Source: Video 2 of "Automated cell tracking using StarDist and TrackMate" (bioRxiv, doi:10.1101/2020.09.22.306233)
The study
The authors combine a deep-learning segmentation tool (StarDist), which finds each cell in every image, with tracking software (TrackMate), which links the detected cell centres between frames, and try this on several kinds of live-cell movie.

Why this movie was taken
It is the example of unlabelled cells filmed in transmitted light. Activated primary mouse CD4+ T cells were placed on a chamber slide coated with ICAM-1, left 20 min, washed gently to remove unbound cells, and filmed at 37°C. Single grey panel, described as brightfield (the methods give a 10x phase contrast objective); no fluorescent marker. Coloured lines are software-drawn local tracks, not structures in the cells; they show part of each track around the current time, so lines are present from the first frame. What the line colours mean is not stated for this movie. One image every 30 s for 10 min (21 frames); no clock is printed. Scale bar 200 µm.

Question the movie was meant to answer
How do individual T cells on ICAM-1 behave over 10 min, and how well do the automatic tracks follow them?

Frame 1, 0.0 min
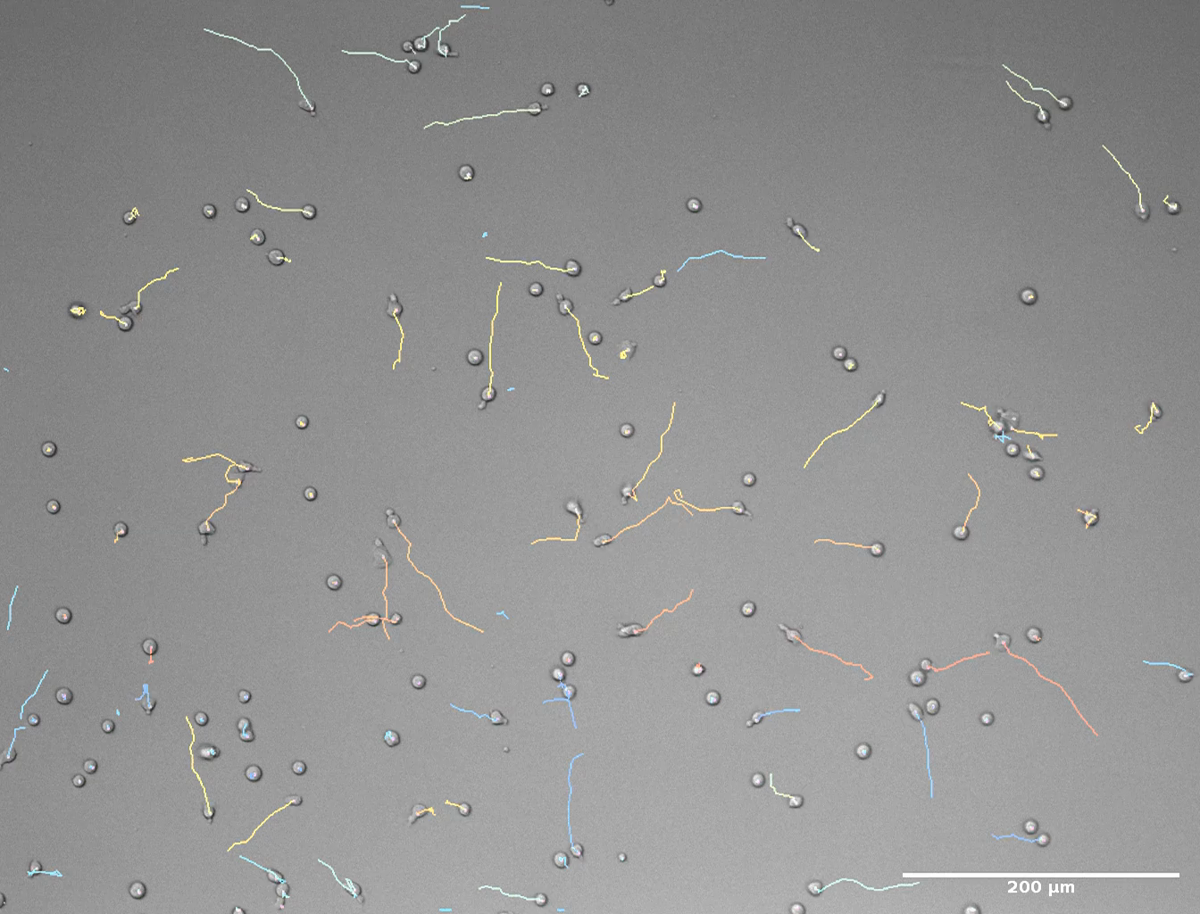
These are activated CD4+ T cells on ICAM-1, the ligand that blood vessel walls and antigen-presenting cells offer to the T-cell integrin LFA-1. In migrating T cells generally, LFA-1 grips ICAM-1 and couples through talin to actin, which polymerises to push out a leading edge, while myosin II contracts the rear and helps release it into a knob-like uropod (PMC4136924 for LFA-1 and myosin). The movie asks how far individual cells crawl in 10 min, with no chemokine gradient described to guide them.

The population is already mixed after settling and washing. Many cells are round, about 11 µm across, with little or no track. They are probably attached without being polarised, though some may be poorly activated or dying. Others are elongated or carry a small knob on one side, so they have already broken symmetry. In several of these the track leaves from the side opposite the knob, which fits a uropod at the back if these lines, already drawn at time zero, show upcoming paths. Some span 80-100 µm, but the time they cover is not stated, so they give no speed yet.

Paths of the polarised cells point in many directions, arguing against a shared cue. A few smooth, round cells carry long tracks too, and these run nearly parallel, which could mean something other than crawling. Actual movement must await later frames.

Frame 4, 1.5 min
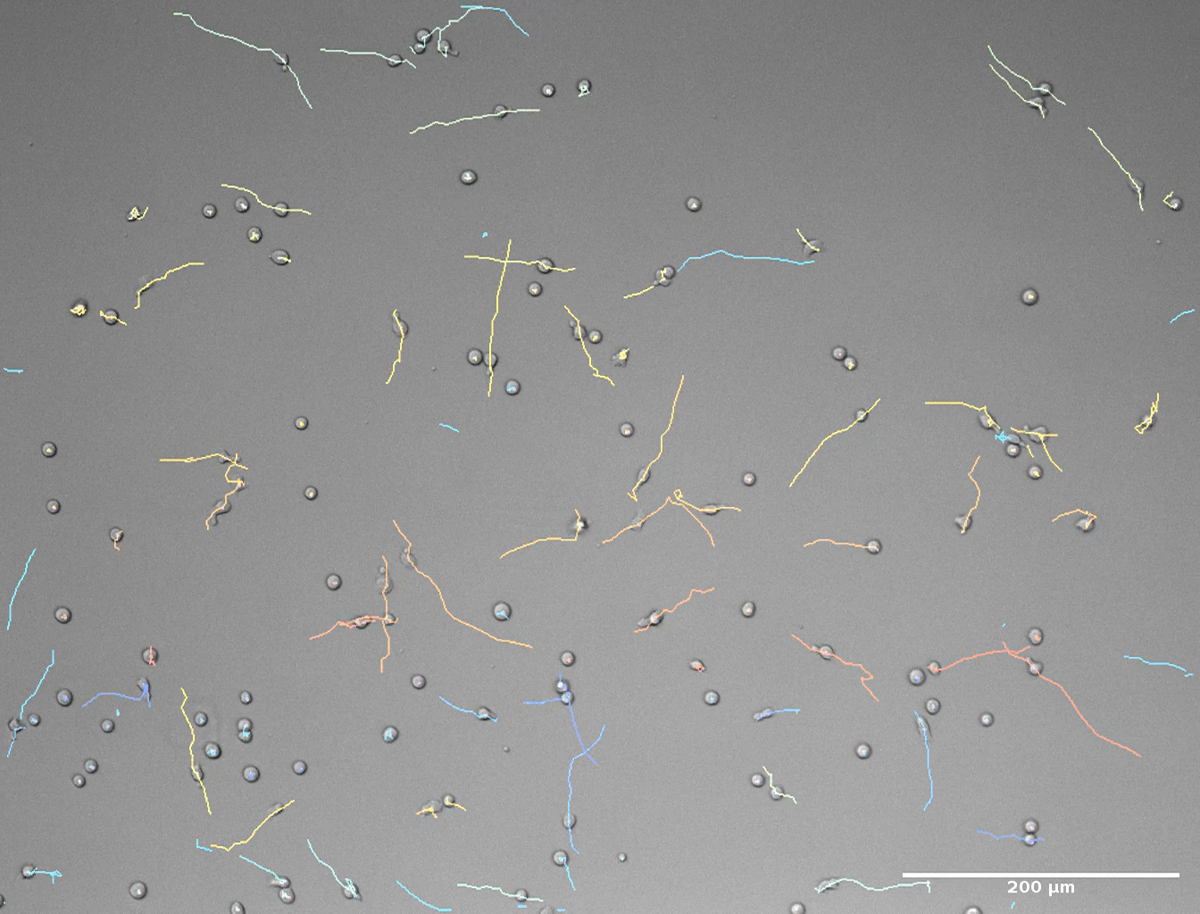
The polarised T cells are now crawling, each along its own heading. Several cover 18-39 µm in 1.5 min, roughly 12-26 µm/min, while most round cells barely shift. Travel in many directions supports self-generated polarity in these cells, with no sign that bulk flow steers them.

A few round cells behave differently. At least four smooth, knobless cells in separate parts of the field slide 13-20 µm, all nearly the same way. A shared heading without visible polarity suggests that fluid is carrying loosely attached cells, although crawling on a hidden contact zone cannot be excluded.

In the mid-field cell with a knob, the body moved away from it, so the knob was at the rear, as expected of a uropod. Another cell flattened into a thin, faint shape while advancing, probably spreading actin-rich membrane over ICAM-1 as LFA-1 bonds form ahead and release behind.

Two round cells also appear mid-field. One is blurred at 1.0 min and sharp by 1.5 min; the other follows a very faint outline about 70 µm away, displaced so that landing would carry it the way the round cells slide. Both are probably settling from suspension, not newly motile.

The cells have followed the lines drawn ahead of them, so those were upcoming paths.

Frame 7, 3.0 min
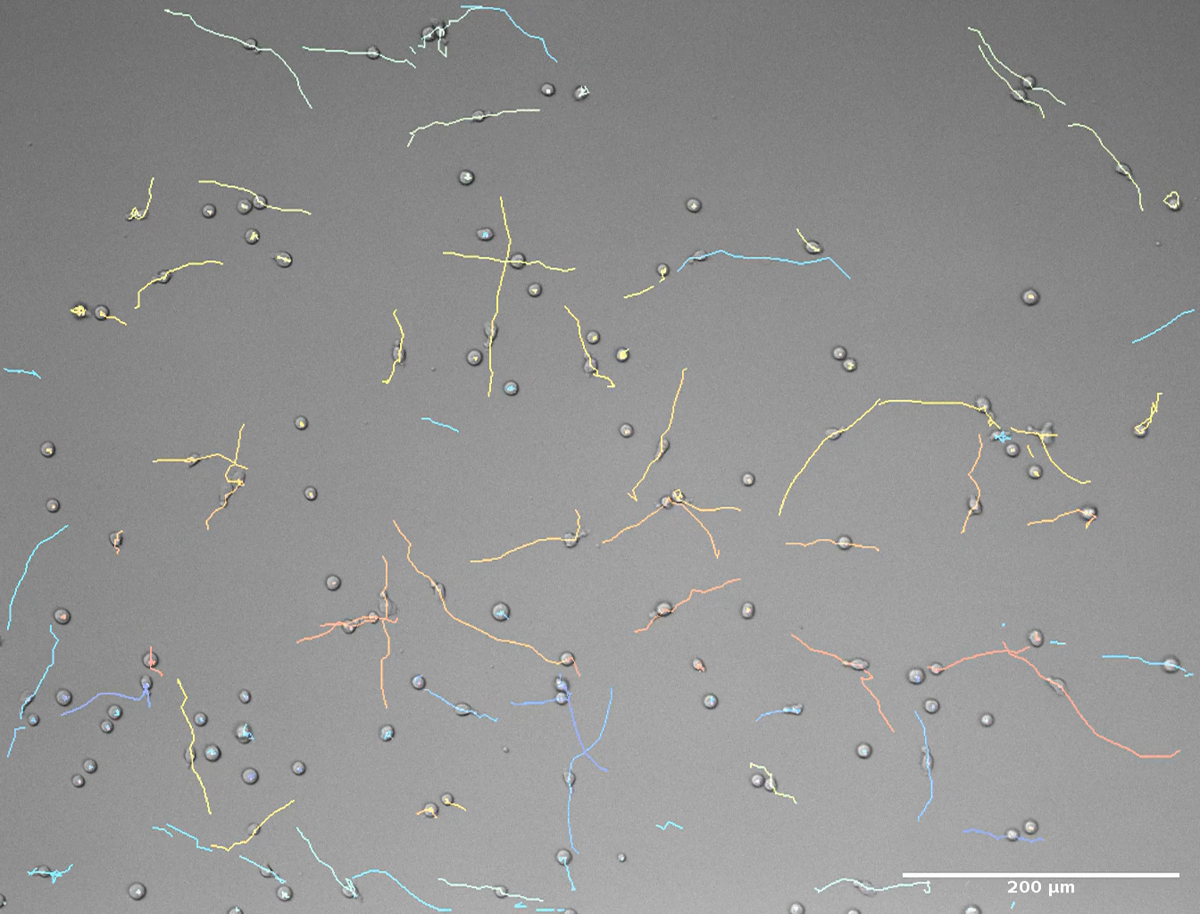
The motile T cells keep crawling at about 14-21 µm/min, but individual cells are changing state. Two approach each other in mid-field and touch by 3.0 min. Near the centre, a crawler that overlapped a round neighbour at 1.5 min leaves on its far side as a thin, spread cell, while the neighbour hardly moves. Contact therefore did not stop it, although its drawn path ends at the neighbour and a new one starts beyond, so the software split one cell in two. One irregular cell pulls in its projections and rounds up without advancing, consistent with lost polarity, while another cell nearer the centre swings its body around and leaves wispy membrane behind, probably its rear detaching after a new front formed. These changes take about a minute, fast enough to reflect remodelling of actin and LFA-1 adhesions without new gene expression.

Not every moving cell is clearly crawling. One smooth, round cell right of centre, still until 1.5 min, now slides about 21 µm with no visible front or rear, on the heading shared by the other sliding round cells. It has probably come loose and is being carried by the fluid.

Another cell, blurred at 2.5 min and sharp about 20 µm away at 3.0 min, strengthens the settling interpretation; it shifts the same way, as expected if the fluid drifts.

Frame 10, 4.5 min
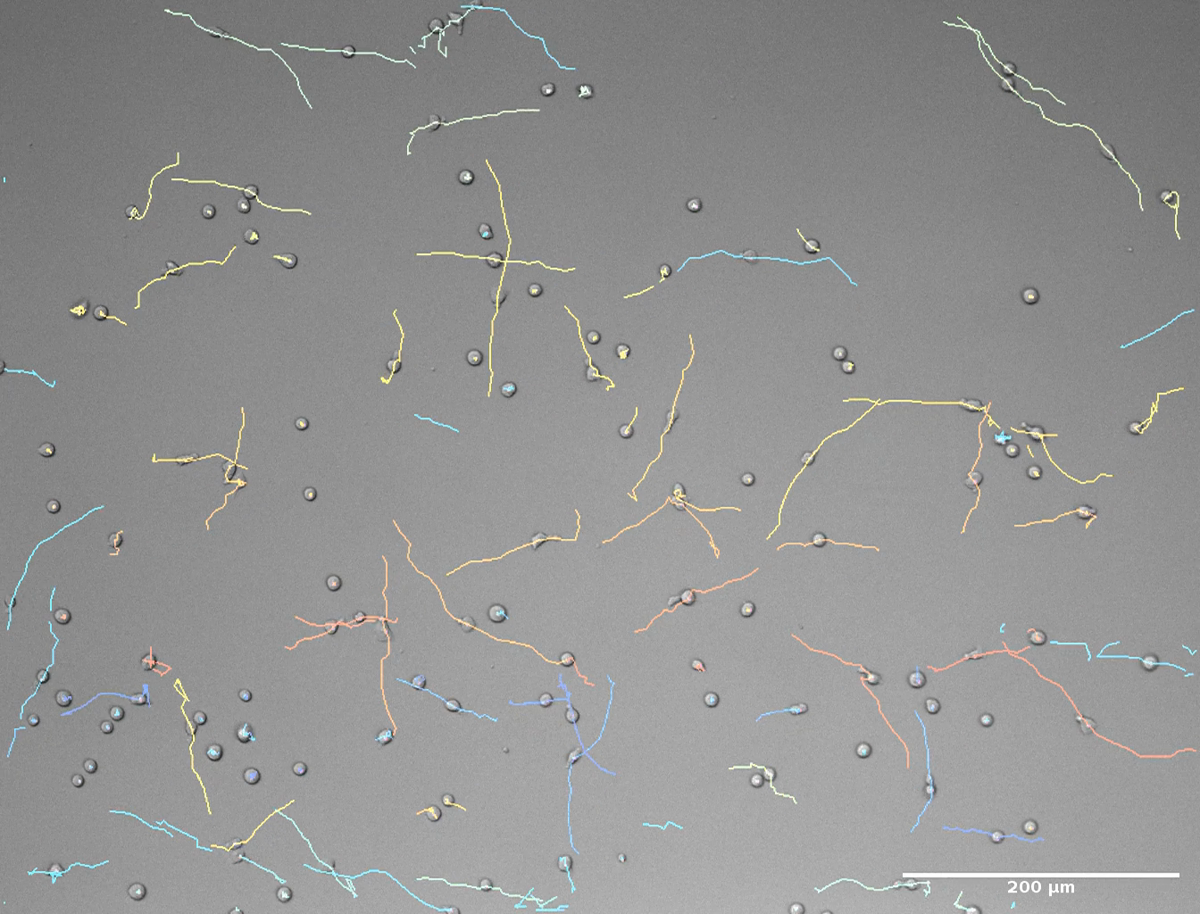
The motile T cells keep crawling while their fronts and rears repeatedly reshape, so polarity is being renewed rather than fixed. In the right half, one compact cell spreads into a thin fan by 4.0 min and is compact again by 4.5 min, advancing about 19 µm overall. This fits actin-driven spreading on ICAM-1 followed by myosin-driven contraction and adhesion release, though neither is visible here. In the lower right, a cell beside a stationary round neighbour stretches thin and moves off about 30 µm, mostly after 3.5 min, so a resting cell can start crawling within a minute. Just below the centre, another cell's body advances about 20 µm, leaving a narrow tail behind, probably a uropod still attached.

Contact has different outcomes: one mid-field pair stays together, while two roundish cells lower down part in different directions.

The round cell right of centre slides another 19 µm, about 12 µm/min, without changing shape. Smooth round cells elsewhere keep the same heading at 10-13 µm/min, whereas crawlers share none, so passive drift of weakly held cells explains it better than a hidden contact zone. Most other round cells hardly shift, so they must be gripping the surface.

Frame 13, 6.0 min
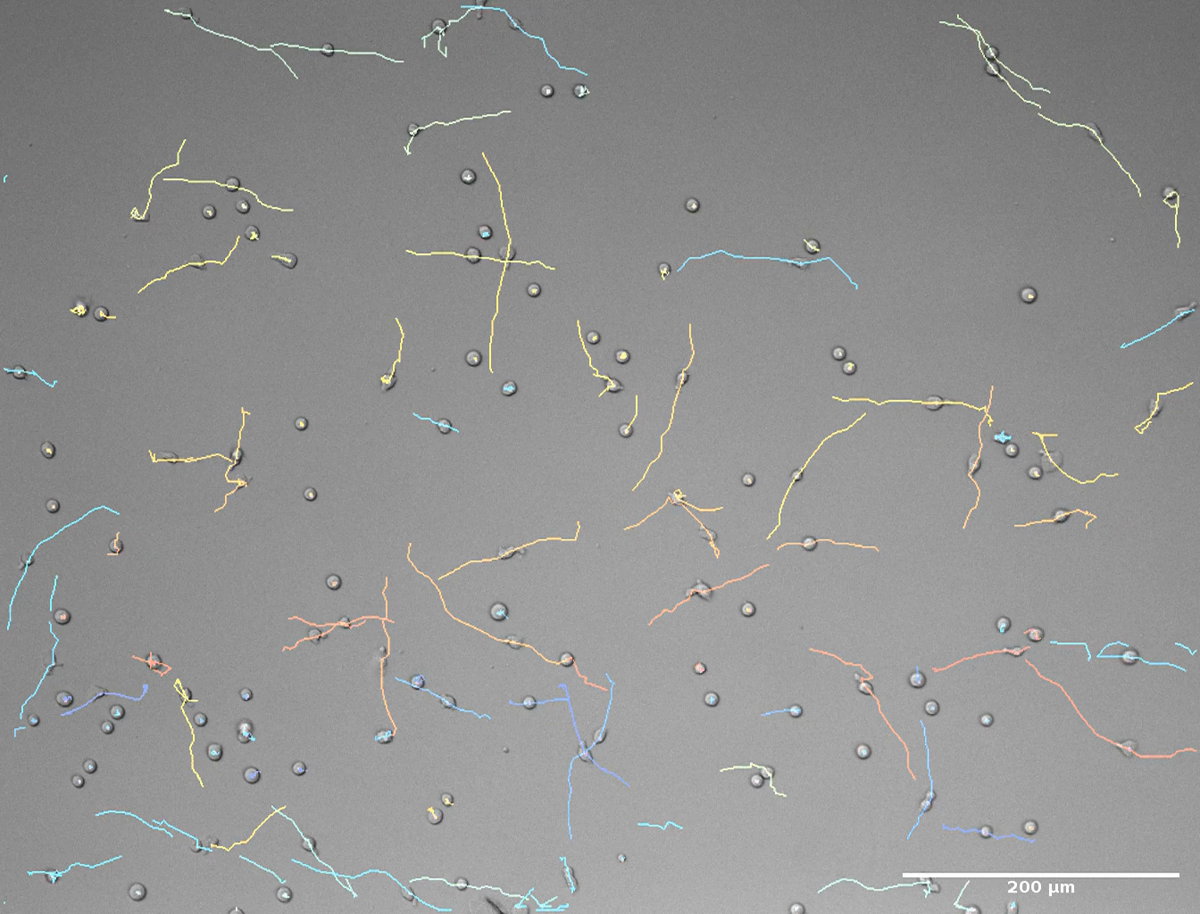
The motile T cells remain polarised, and contact neither reliably stops them nor separates them. Near the centre, one of two overlapping cells slips out from 5.0 min and ends about 30 µm away, flattened and thin, while its round neighbour stays put. In the upper right, two cells instead travel together for about 17 µm with their spacing almost unchanged; adhesion or similar headings could explain this.

Forward drive also varies. A cell below centre advances about 25 µm as it alternates between spread and compact shapes, consistent with repeated cycles of actin-driven protrusion and myosin-driven contraction. Another, to its right, throws out irregular projections but gains only about 11 µm, probably because competing protrusions have not resolved into one front.

Two round cells newly come into focus by 5.5 min, after faint, blurred outlines at 5.0 min to one side of where each lands. They are probably settling and drifting in the fluid, while attached cells still crawl in many directions.

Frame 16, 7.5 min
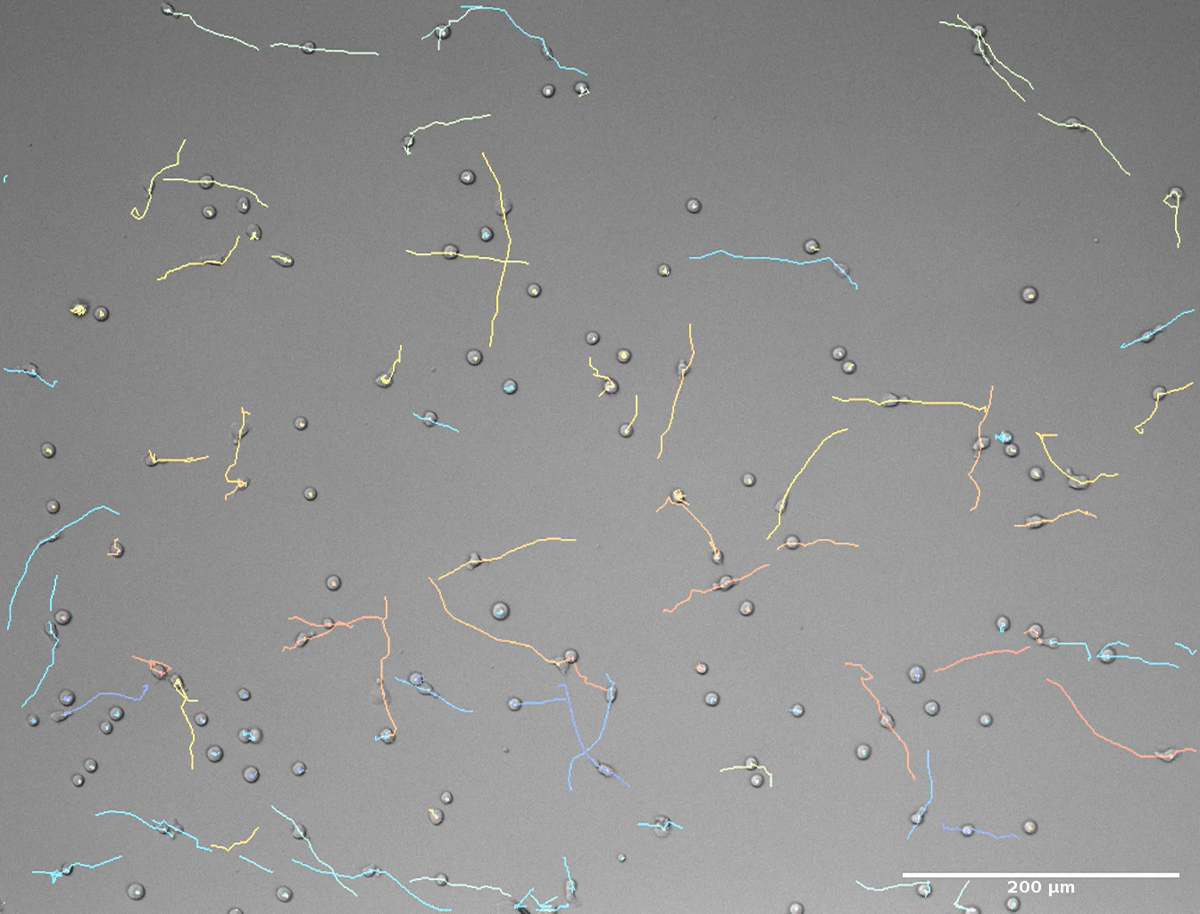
The motile T cells still renew their polarity as they crawl, and several now meet stationary neighbours. Below the centre, a thin, spread cell advances about 37 µm and touches a round cell by 7.0 min; the round cell barely moves. In the lower right, another spread cell reaches a round neighbour and comes out on its far side. Both drawn paths break at these contacts, so the software probably loses or merges touching cells.

The irregular cell near the centre is now more compact, tapers along its path and advances about 17 µm, up from 11 µm, supporting the idea that competing protrusions had held it back. Just above it, the cell that slipped off its round neighbour goes the other way: it contracts from its flattened shape and slows almost to a stop, probably because front protrusion has weakened.

The upper-right pair still travels together, whereas two cells lower down separate from about 17 to 55 µm. Another cell appears blurred at 6.5 min and is probably settling.

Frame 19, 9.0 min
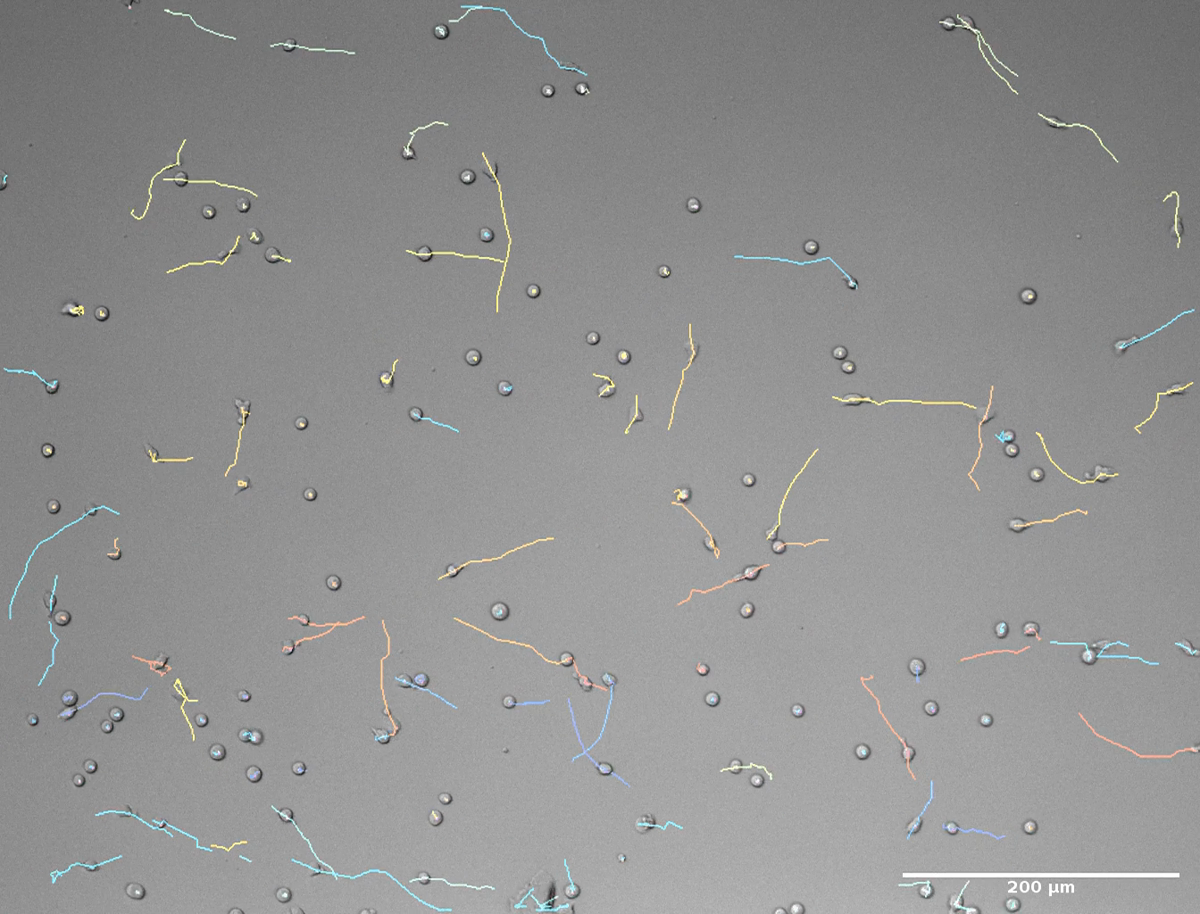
The T cells are switching between resting and crawling within about a minute, so a round shape is a state that some of them can leave. Near the centre, a round cell stays still until 8.0 min, spreads an irregular front by 8.5 min and advances about 13 µm, probably as actin protrusion and LFA-1 grip restart together. The opposite happens right of centre, where a thin cell contracts into a compact body and stops after 8.5 min.

The cell that had slipped off its neighbour and stalled now heads back about 10 µm, tapered toward where it came from. Probably its old front collapsed and a new one formed on the opposite side, so the stall looks like a step in repolarisation.

Below the centre, the spread cell emerges beyond its round neighbour by 8.0 min, having passed along or beneath it. Contact therefore did not stop it, although its track is split there. The once-irregular cell keeps its single heading, covering about 21 µm.

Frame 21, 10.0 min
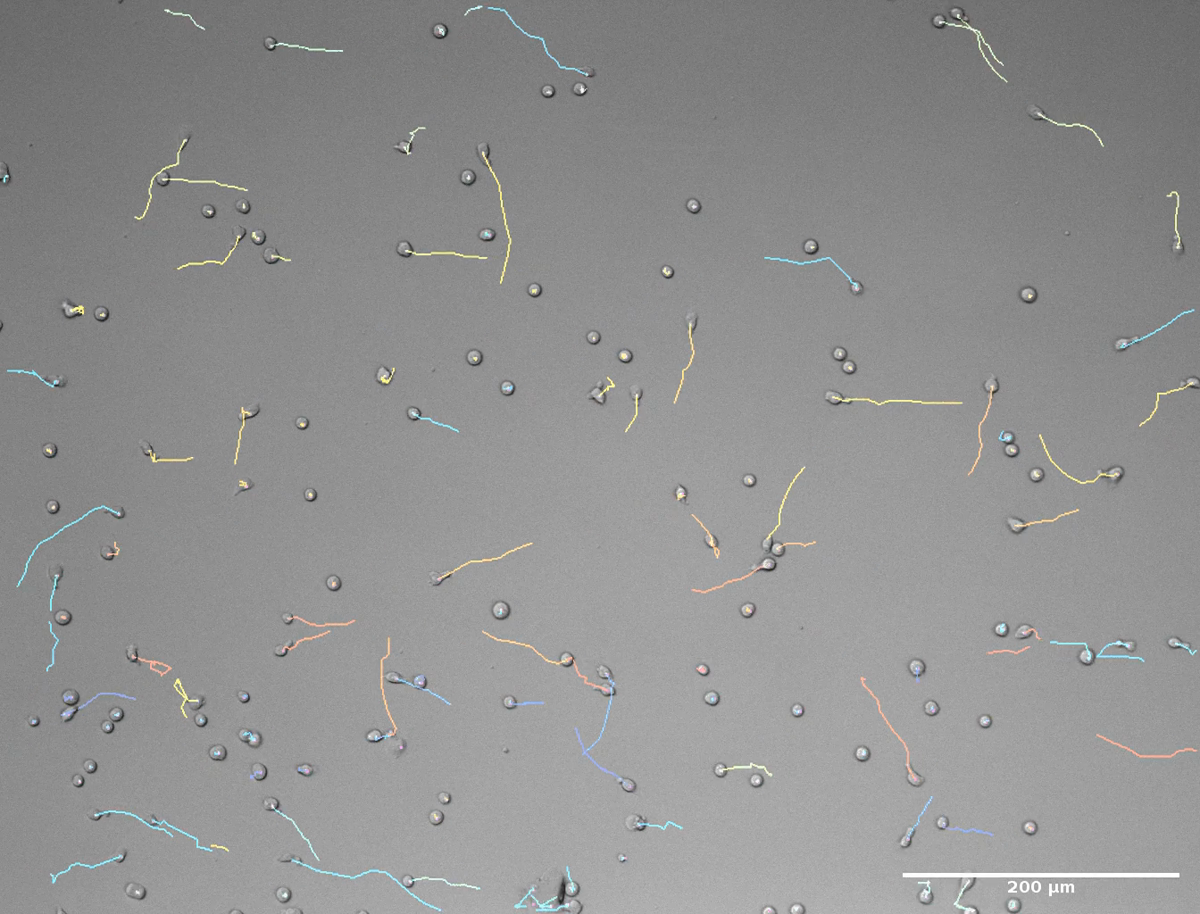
The T cells end the movie still split between crawlers and resting cells: many polarised cells gain another 13-23 µm in this minute, on different headings, while most round ones hardly shift. Right of centre, a cell that was thin and faint at 9.0 min becomes more compact while advancing about 23 µm, so contraction need not mean stopping; myosin II is probably pulling the rear in while the front still grips ICAM-1. Below centre, another crawler moves about 21 µm with a narrow knob trailing, consistent with a uropod.

A few smooth round cells still slide 12-15 µm along their common heading, consistent with drift. The round slider right of centre, however, moves only 2-3 µm now that it touches a crawler, so contact with a cell gripping ICAM-1 may have caught it.

The cell that had turned back near the centre stays within about 2 µm and remains tapered, so its new polarity has not yet produced sustained crawling. Just right of it, another crawler reaches that touching pair, its tail still behind it; lower down, two tracked cells also meet. The movie ends before either outcome is clear. Tracks follow isolated cells well, but contact remains their weak point, and they do not separate crawling from drift.

